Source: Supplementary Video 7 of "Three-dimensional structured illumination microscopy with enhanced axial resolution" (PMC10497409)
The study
The authors develop two ways to work on the axial resolution of 3D SIM, a mirror opposite the sample that creates four-beam interference (four-beam SIM) and deep learning, and test them on fixed and live cells.

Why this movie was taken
It tries repeated volumetric (4D) imaging of living cells with four-beam SIM, which needs 15 raw images per plane at 60 nm axial steps. Live U2OS cells, otherwise untreated, were stained with 200 nM Potomac Gold, a bright, photostable dye that labels membranes throughout the cell (greyscale, one channel). The printed clock runs from 0 to 406.8 s; the caption refers to a 1st and a 10th timepoint, so about 45 s apart if these are the clock's ends and spacing is even. Whether the view is a single plane or a projection is not stated. Scale bars: 5 µm in the main view, 1 µm in the insets. Arrows and a rectangle were added by the authors; at the end two enlarged insets compare t = 0 s (left) with t = 406.8 s (right). The caption says the red arrows refer to mitochondria.

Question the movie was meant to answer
How do the cell's membranes and organelles look over repeated four-beam SIM volumes, and does anything change?

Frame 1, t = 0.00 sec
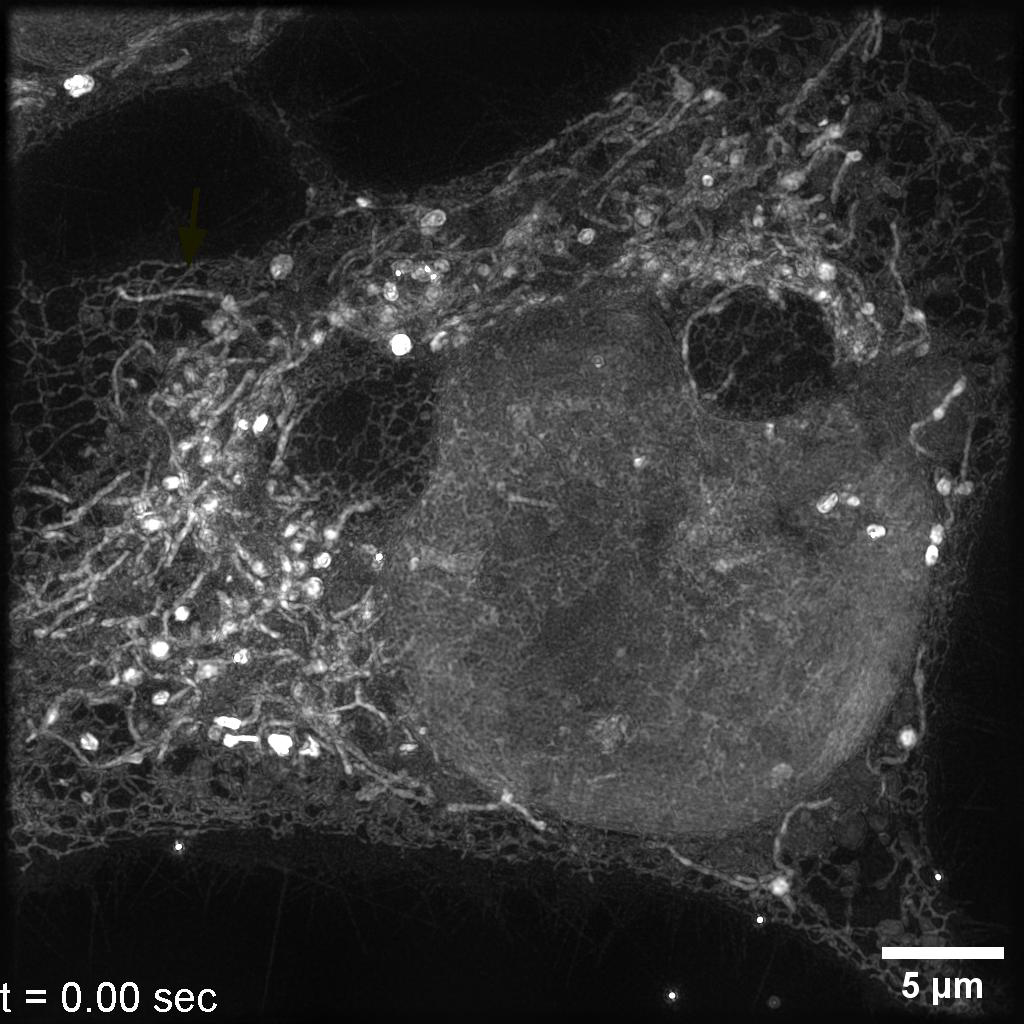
This is a living U2OS osteosarcoma cell, with Potomac Gold staining its membranes generally, so organelles must be told apart by shape. The endoplasmic reticulum (ER) forms a polygonal mesh of tubules joined at three-way junctions and is best resolved in the thin periphery. Mitochondria are the thicker, brighter threads crowded beside the nucleus and reaching outward. Bright round bodies, some ring-like, are probably endosomes or lysosomes, but a general membrane dye cannot settle this.

The nucleus is the broad, hazy territory about 20 µm across. Fine texture and a few vesicles appear over it, suggesting that membrane at its surface contributes to the view. Its upper border curves around a round pocket about 6 µm wide that contains ER mesh and so looks like cytoplasm, perhaps a nuclear indentation.

In living cells generally, motors and the cytoskeleton move these organelles, ER tubules extend and fuse, and mitochondria bend, divide and fuse. Repeated volumes over about seven minutes test whether such changes can be followed, and whether the cell tolerates the light dose.

At the start the cell looks healthy: it is spread, its ER is continuous, and many mitochondria are elongated rather than uniformly fragmented or swollen. One frame cannot show motion.

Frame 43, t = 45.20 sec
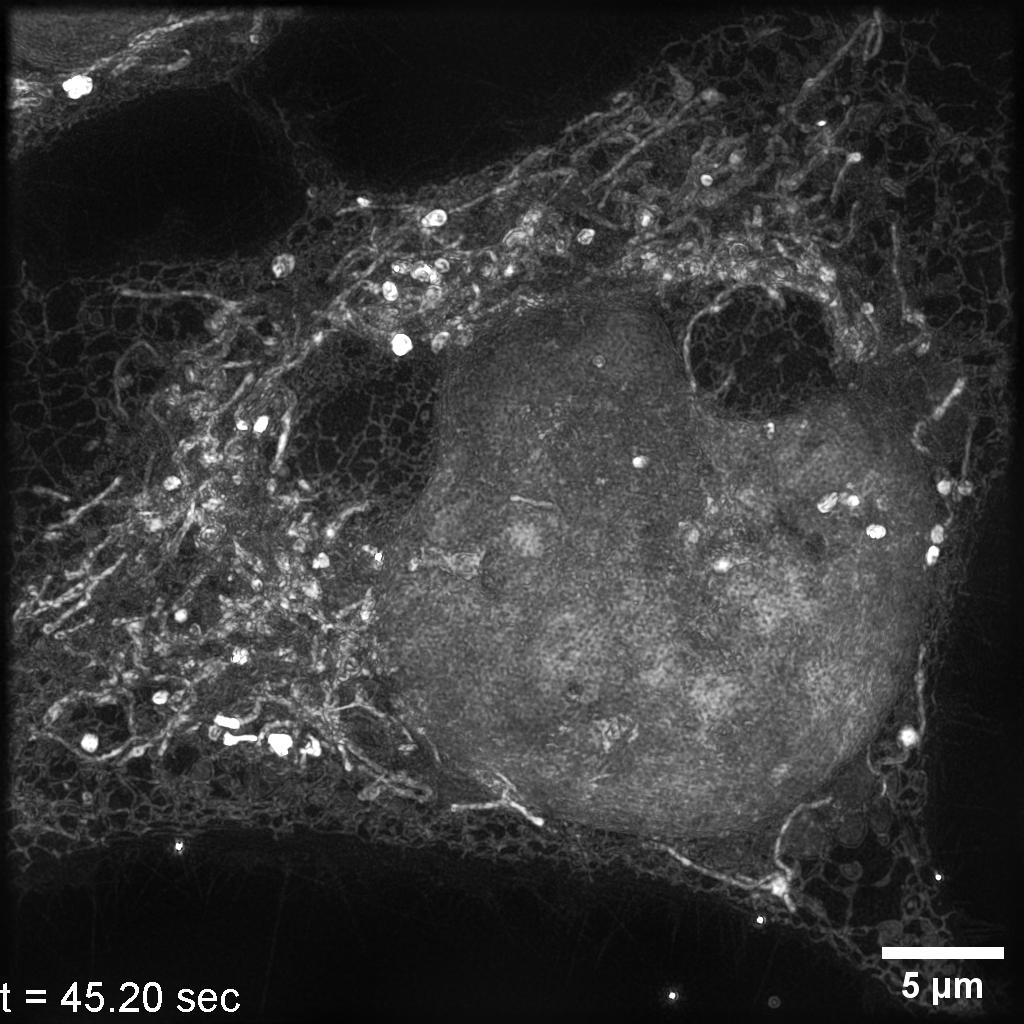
The cell keeps its overall organization over this one 45 s step, while its small organelles shift locally. Several bright round bodies in the mitochondria-rich cytoplasm beside the nucleus fade or vanish from their places, whereas others, including those at the far nuclear edge, hardly move. That mixture fits vesicles carried by motors alongside tethered or resting ones, though sampling this coarse cannot link old positions to new. Mitochondria are still threads, and I see no clear fission or fusion, but a few in the outer cytoplasm beside the nucleus now end in small rings where they ended in solid bright tips. That may be local widening, or simply a better-resolved tip.

The long mitochondrion near the upper-left cell edge stays in place and loses the hook at its outer end. It is about a quarter dimmer, but so is the ER around it, so the loss is not specific to mitochondria.

The largest change is over the nucleus, where the fine mesh gives way to speckled, brighter patches. Its outline is stable and sideways drift is tiny, so the view has probably reached a slightly different level of the nuclear envelope and overlying ER, through cell movement or focus drift. That would explain the dimmer edge as well; uniform bleaching would not brighten these patches. Real membrane remodelling could contribute.

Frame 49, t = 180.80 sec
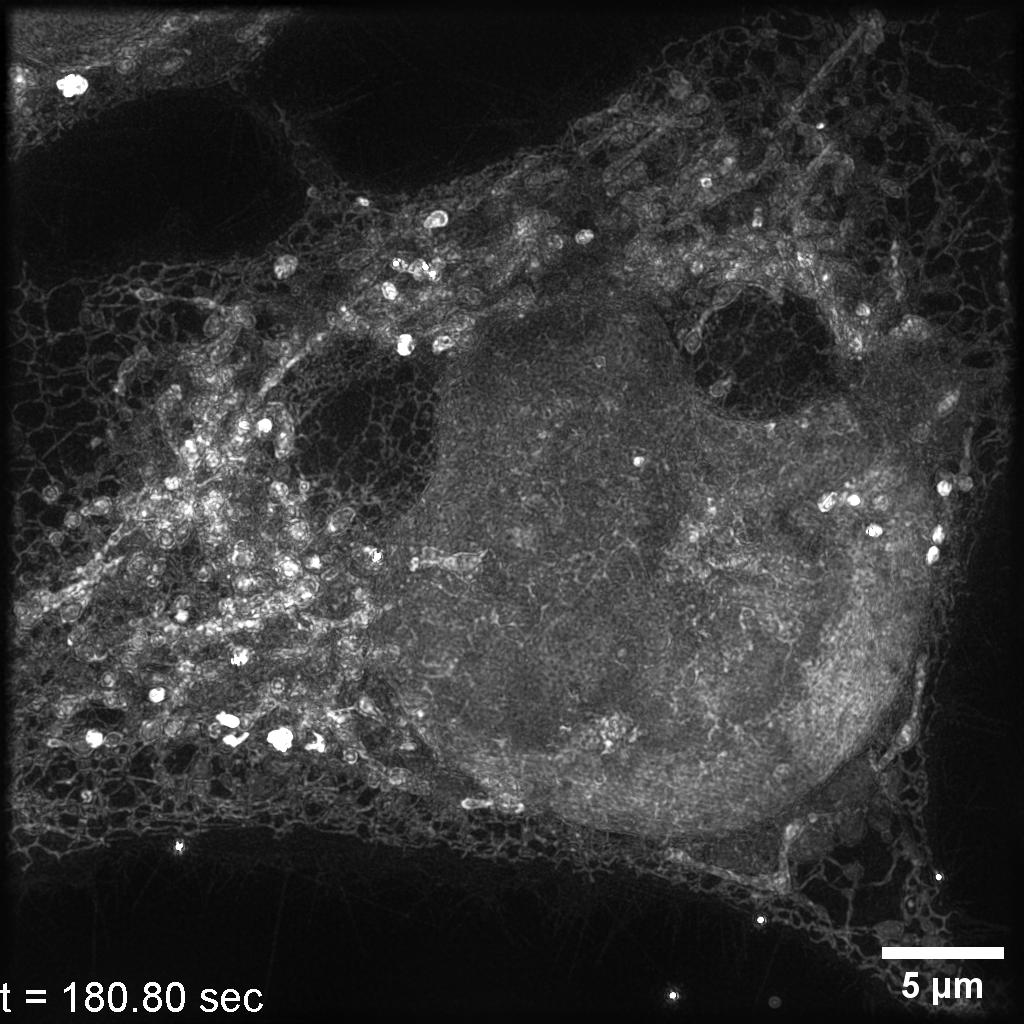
The mitochondria are losing their thread shape: over these 135 s, many slender bright filaments become shorter, wider and paler inside, and ring-like bodies crowd the cytoplasm beside the nucleus. At 90 s many threads remain but some have thickened; rounding is widespread by 135 s. The clearest case is the long mitochondrion near the upper-left cell edge. It is one continuous thread at 90 s, but by 135 s its outer end is a hollow bulb and its inner part is beaded, and by 181 s two swellings are joined by a strand no brighter than the ER. This is pearling, a beads-on-a-string change in which the tube need not divide. A lone rod in the outer cytoplasm, about 1.8 µm long at 45 s, becomes a ring about 0.8 µm across without dividing. It would enclose roughly twice the rod's volume or more if round in depth, which favours swelling. The mitochondrion lining the round pocket likewise bulges into a ring at one end.

Light-induced stress is a likely cause: in other dye-stained cells, excitation makes mitochondria bead within about 20 s (PMC11853634) or swell (PMC9907107). Without an unilluminated control or a potential reporter, that remains a guess.

The peripheral ER stays networked and sharp, and many bright vesicles barely move, so focus drift cannot explain the change of shape. Worm-like strands over the nucleus, probably ER or envelope folds, replace the speckled patches, although a level shift could contribute there.

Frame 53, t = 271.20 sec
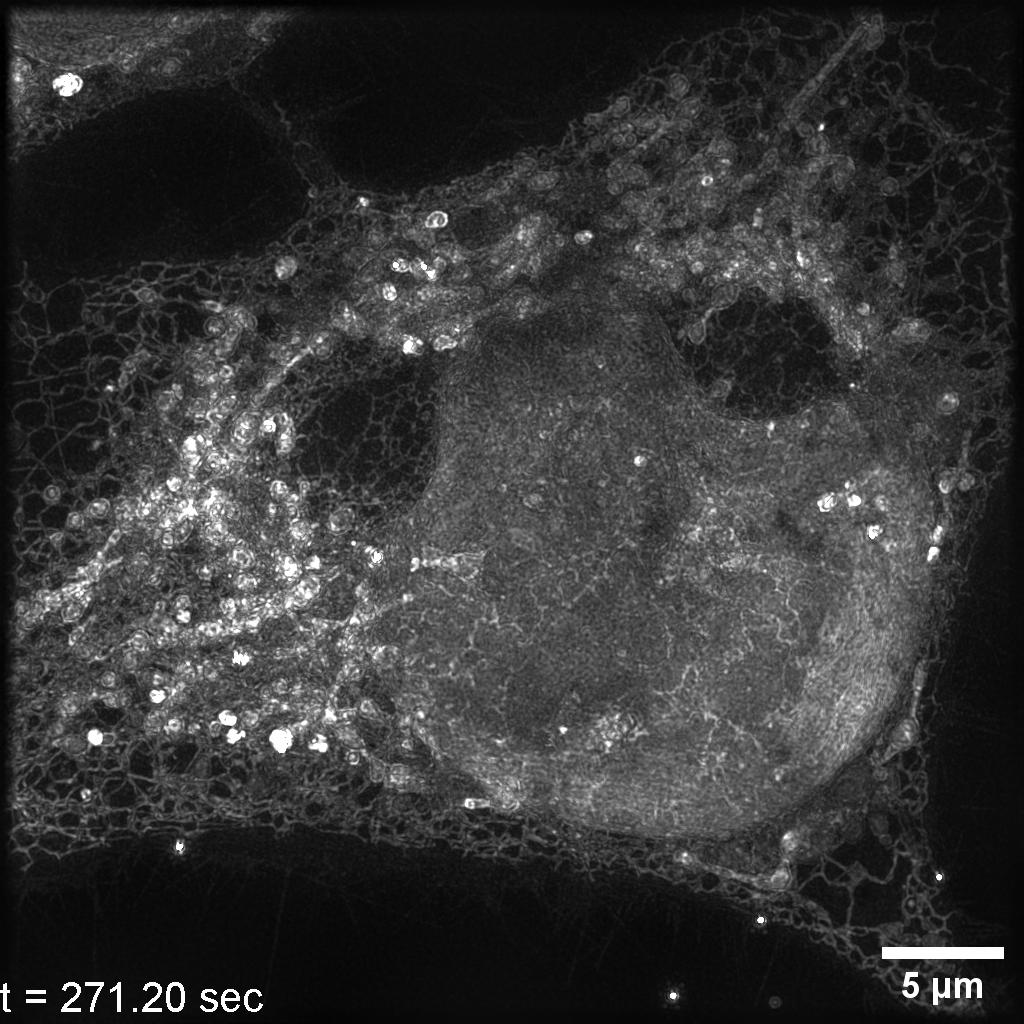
The mitochondria keep rounding up, and the change is plain in the thin edge of the cell, where a small shift in viewing level matters less. The bent mitochondrion just below the nucleus's lower right already carries bulbs at its bend and both ends at 181 s; by 271 s its upright arm has shortened from about 2 to 1.5 µm, drawing two bulbs together. A short rod beside the nucleus's right side becomes a ring-like body. In the pearled mitochondrion near the upper-left edge, the outer bulb is now round and the inner one changes from a solid rod to a hollow one, while the strand between them fades to the brightness of ER. That fits bulbs drawing in membrane from the tube between them, perhaps through membrane tension with continued swelling; whether the strand has parted is not resolved. Some mitochondria stay elongated, including the straight one reaching the far cell edge beyond the round pocket, so the response is uneven.

The ER remains a continuous network, so general membrane breakdown is not evident.

Over the nucleus, speckled patches return at 226 s, then strands reappear in similar places, more continuous than before. The upper-left edge's ER dims and recovers in step, as it did around the first speckled timepoint. This makes a changing view of the nuclear surface likelier than the progressive replacement I implied, although the strands may also be growing.

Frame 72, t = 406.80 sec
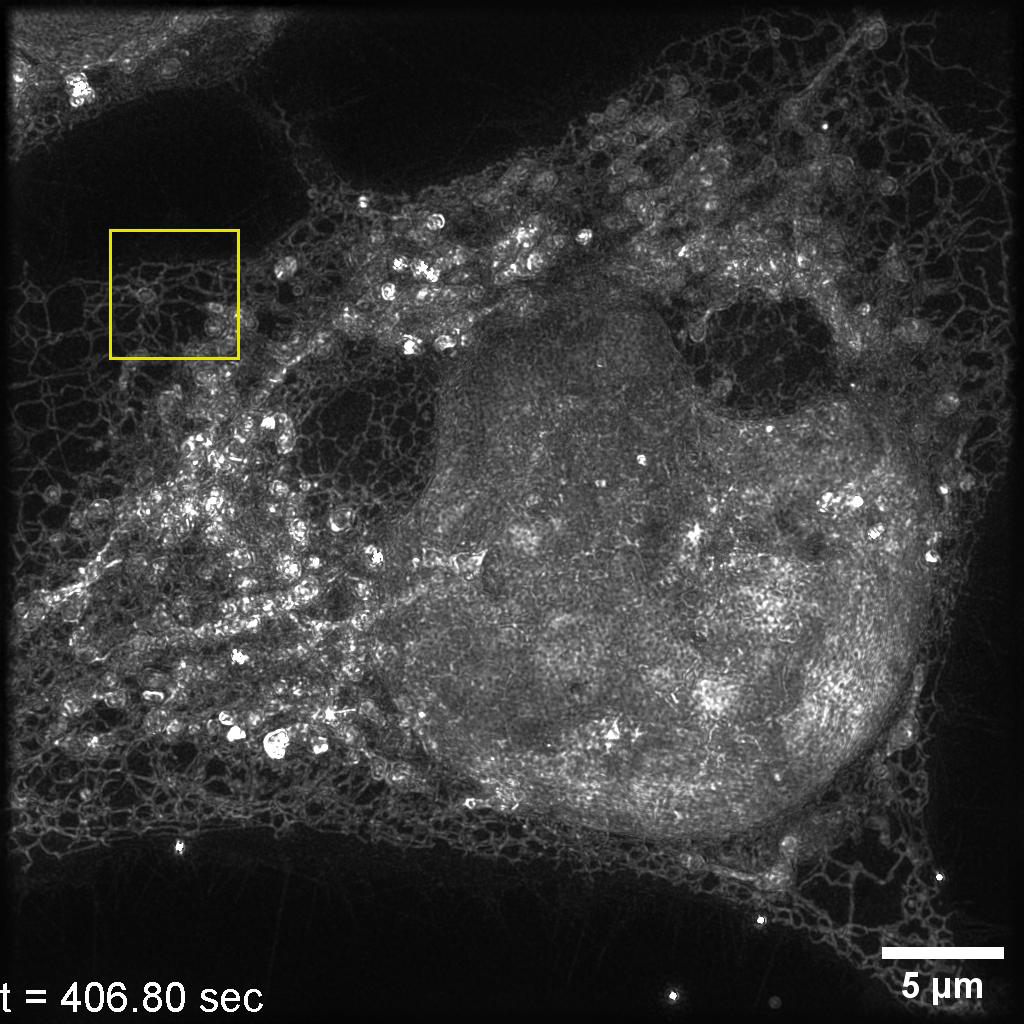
The mitochondria do not recover: over these last 135 s the cytoplasm beside the nucleus stays crowded with rounded and ring-like bodies, and few slender threads return. The bent mitochondrion below the nucleus keeps its bulbs, and in the boxed edge region the two bodies left by the pearled thread hold their places, the outer one round and the inner one shortening from a hollow rod into a more compact ring. The straight mitochondrion near the far cell edge keeps its width of about 0.23 µm along its middle, but a rounded body forms at its inner end, so even this one may be only partly spared. The loss of shape is slower now but still uneven. This fits sustained stress or swelling, though light damage remains a guess without an unilluminated control.

The peripheral ER is still a joined polygonal network with local rearrangements, so the cell has not broken down generally. Several bright vesicles shift or disappear, while others stay put.

Over the nucleus, the strands give way to speckled patches by 316 s, and these brighten slightly further by the end, while the upper-left edge's ER dims again. This second reversal weakens my suggestion that the strands were growing and favours a changing view of the nuclear surface. Striped or angular bright spots there probably reflect reconstruction errors from motion, not membrane shape.

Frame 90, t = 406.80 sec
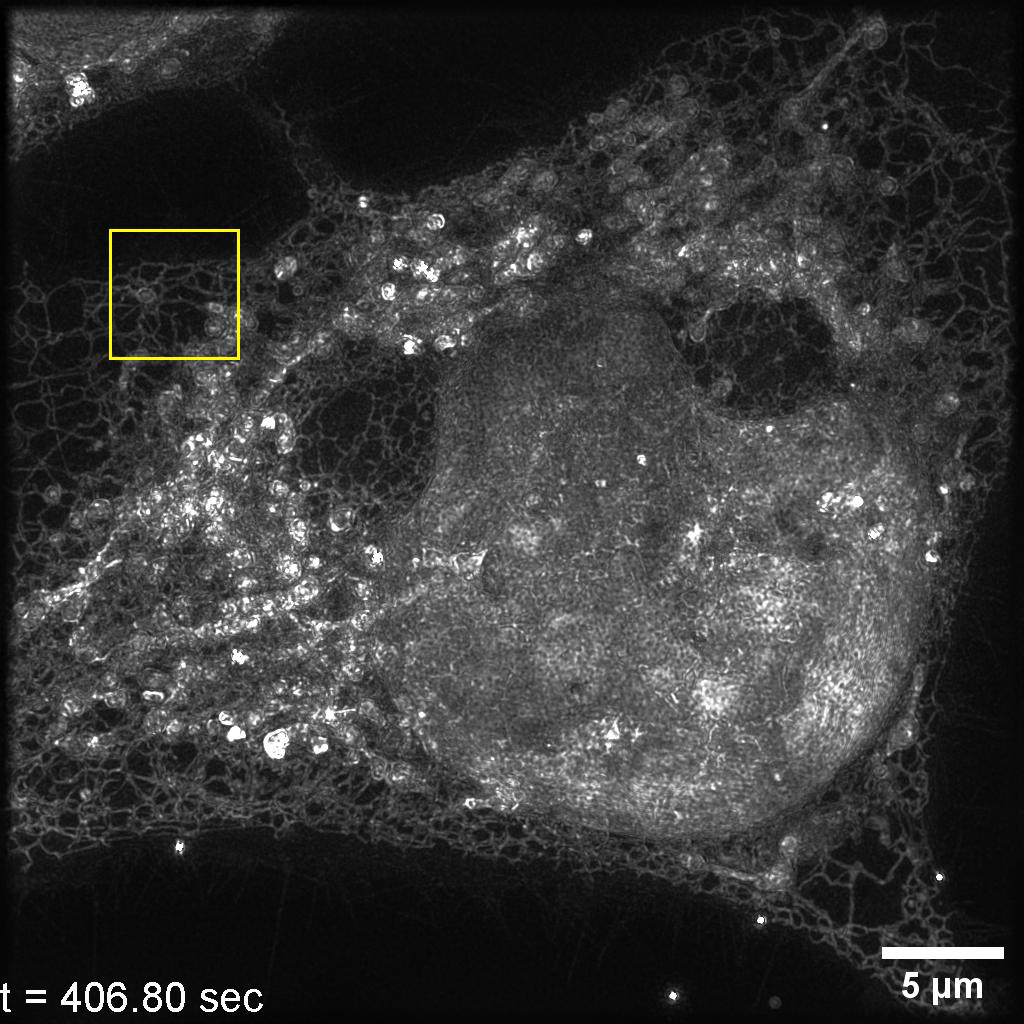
The cell shows nothing new here: the clock stays at 406.80 s and every organelle keeps its exact position, so this is the last timepoint held on screen, not a cell that has stopped moving. Its stillness says nothing about whether the mitochondria have stabilised.

The held view does show why the boxed region is useful. In this thin edge of the cell, ER tubules meet around a small ring-like body, and a second ring and larger rounded bodies lie at the border with the crowded cytoplasm. With little overlapping membrane, their outlines can be judged better than beside the nucleus. The first two are almost certainly rounded parts of a mitochondrion, because each can be followed back to one end of the long thread seen there at the start; shape alone could not exclude an endosome or lysosome. ER tubules touching the outer one would fit the ER–mitochondria contacts known from other cells, although closeness alone does not prove a contact.

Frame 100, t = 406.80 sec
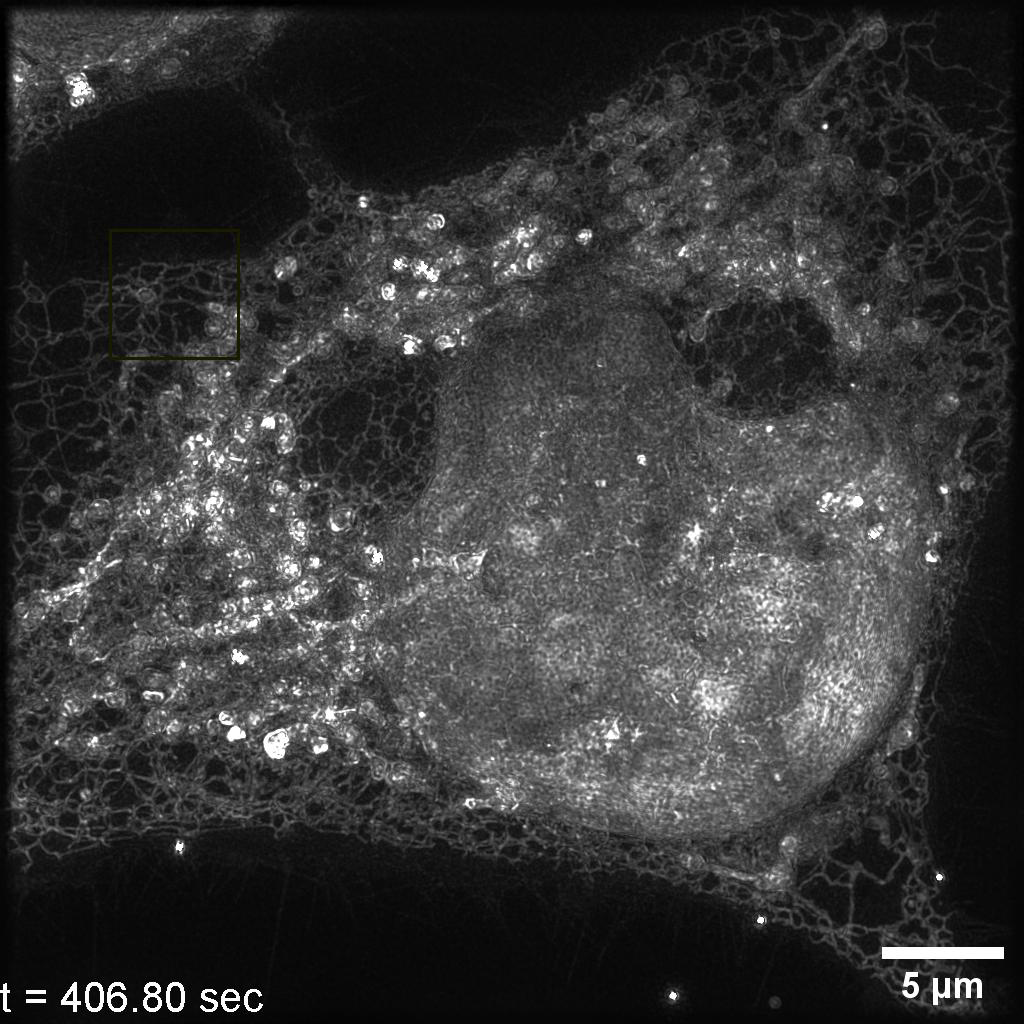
The cell shows no new biology here: this is still the held 406.80 s timepoint, and its ER, mitochondria and vesicles keep exactly the same positions while only the authors' rectangle fades. No time has passed for the cell, so this adds no evidence for or against mitochondrial recovery.

The same view does show how unevenly the cell packs its organelles. The ER forms an open polygonal mesh in two pockets, the round one indenting the nucleus and another between the nucleus's left side and the crowded cytoplasm, with vesicles and rounded bodies mostly at their rims. The ER in these pockets is still joined at three-way junctions close to the altered mitochondria, which supports damage that is selective rather than a general loss of membrane integrity. Why larger organelles are sparse there is unclear; the cytoplasm may be thin, or something unstained above or below may exclude them.

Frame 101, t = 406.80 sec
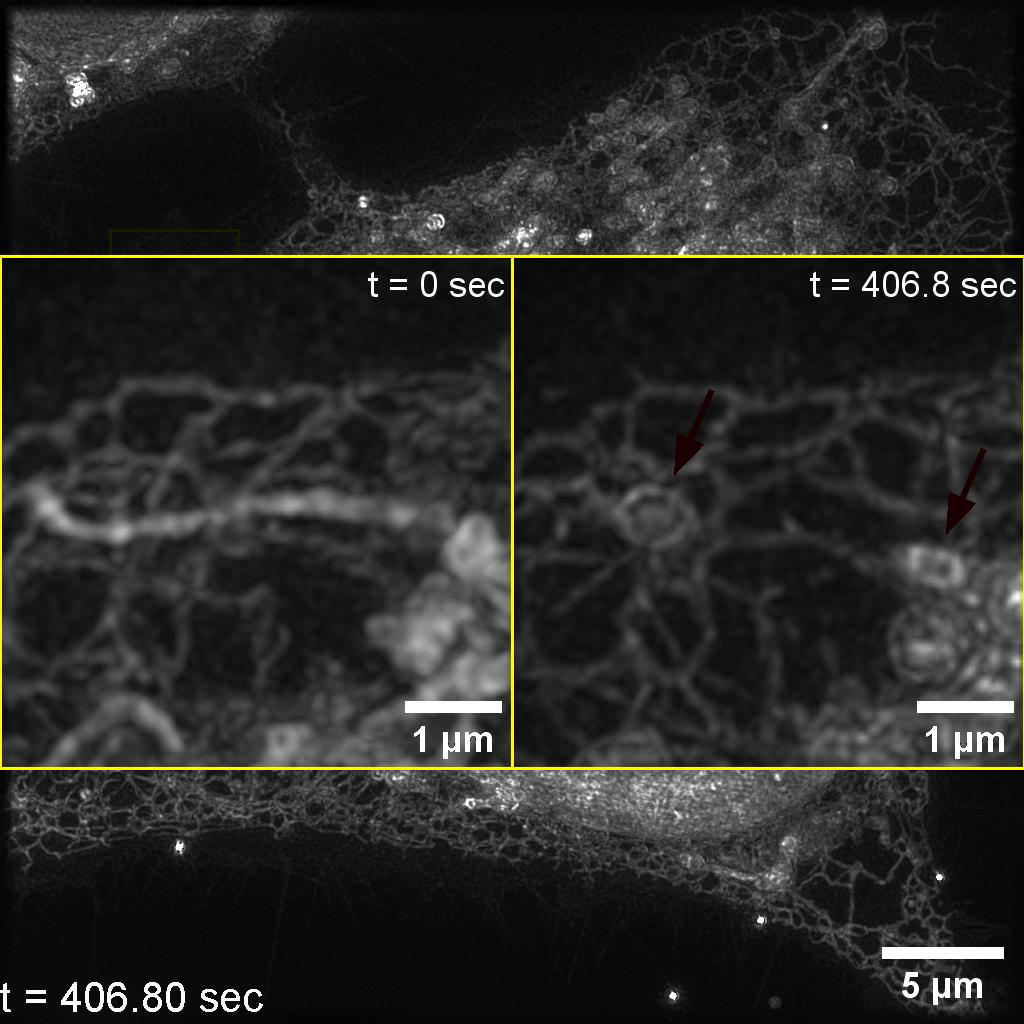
The mitochondrion in this thin edge of the cell has lost its thread form: at 0 s it is a slender filament about 4.5 µm long, and by 406.8 s two hollow-looking bodies, about 0.5 to 0.8 µm across, lie along its former path. The arrows mark both as mitochondria, which agrees with their history: at the intervening timepoints the same thread bulged at its outer end and beaded along its inner part, until only a thin strand joined two swellings. A curved mitochondrion nearby also becomes short and lumpy.

The simplest reading is therefore pearling followed by rounding, probably with swelling, since the bodies are wider than the thread. Neither retraction nor departure of the thread is needed, because both swellings formed in place. Whether the strand finally parted cannot be told, so two separate mitochondria are likely but not proven. The left body's concentric outlines might reflect its inner and outer membranes or remaining cristae, but reconstruction ringing could mimic them.

The surrounding ER has rearranged yet stays joined, so the damage is selective. Light stress remains the likeliest cause, untested here.

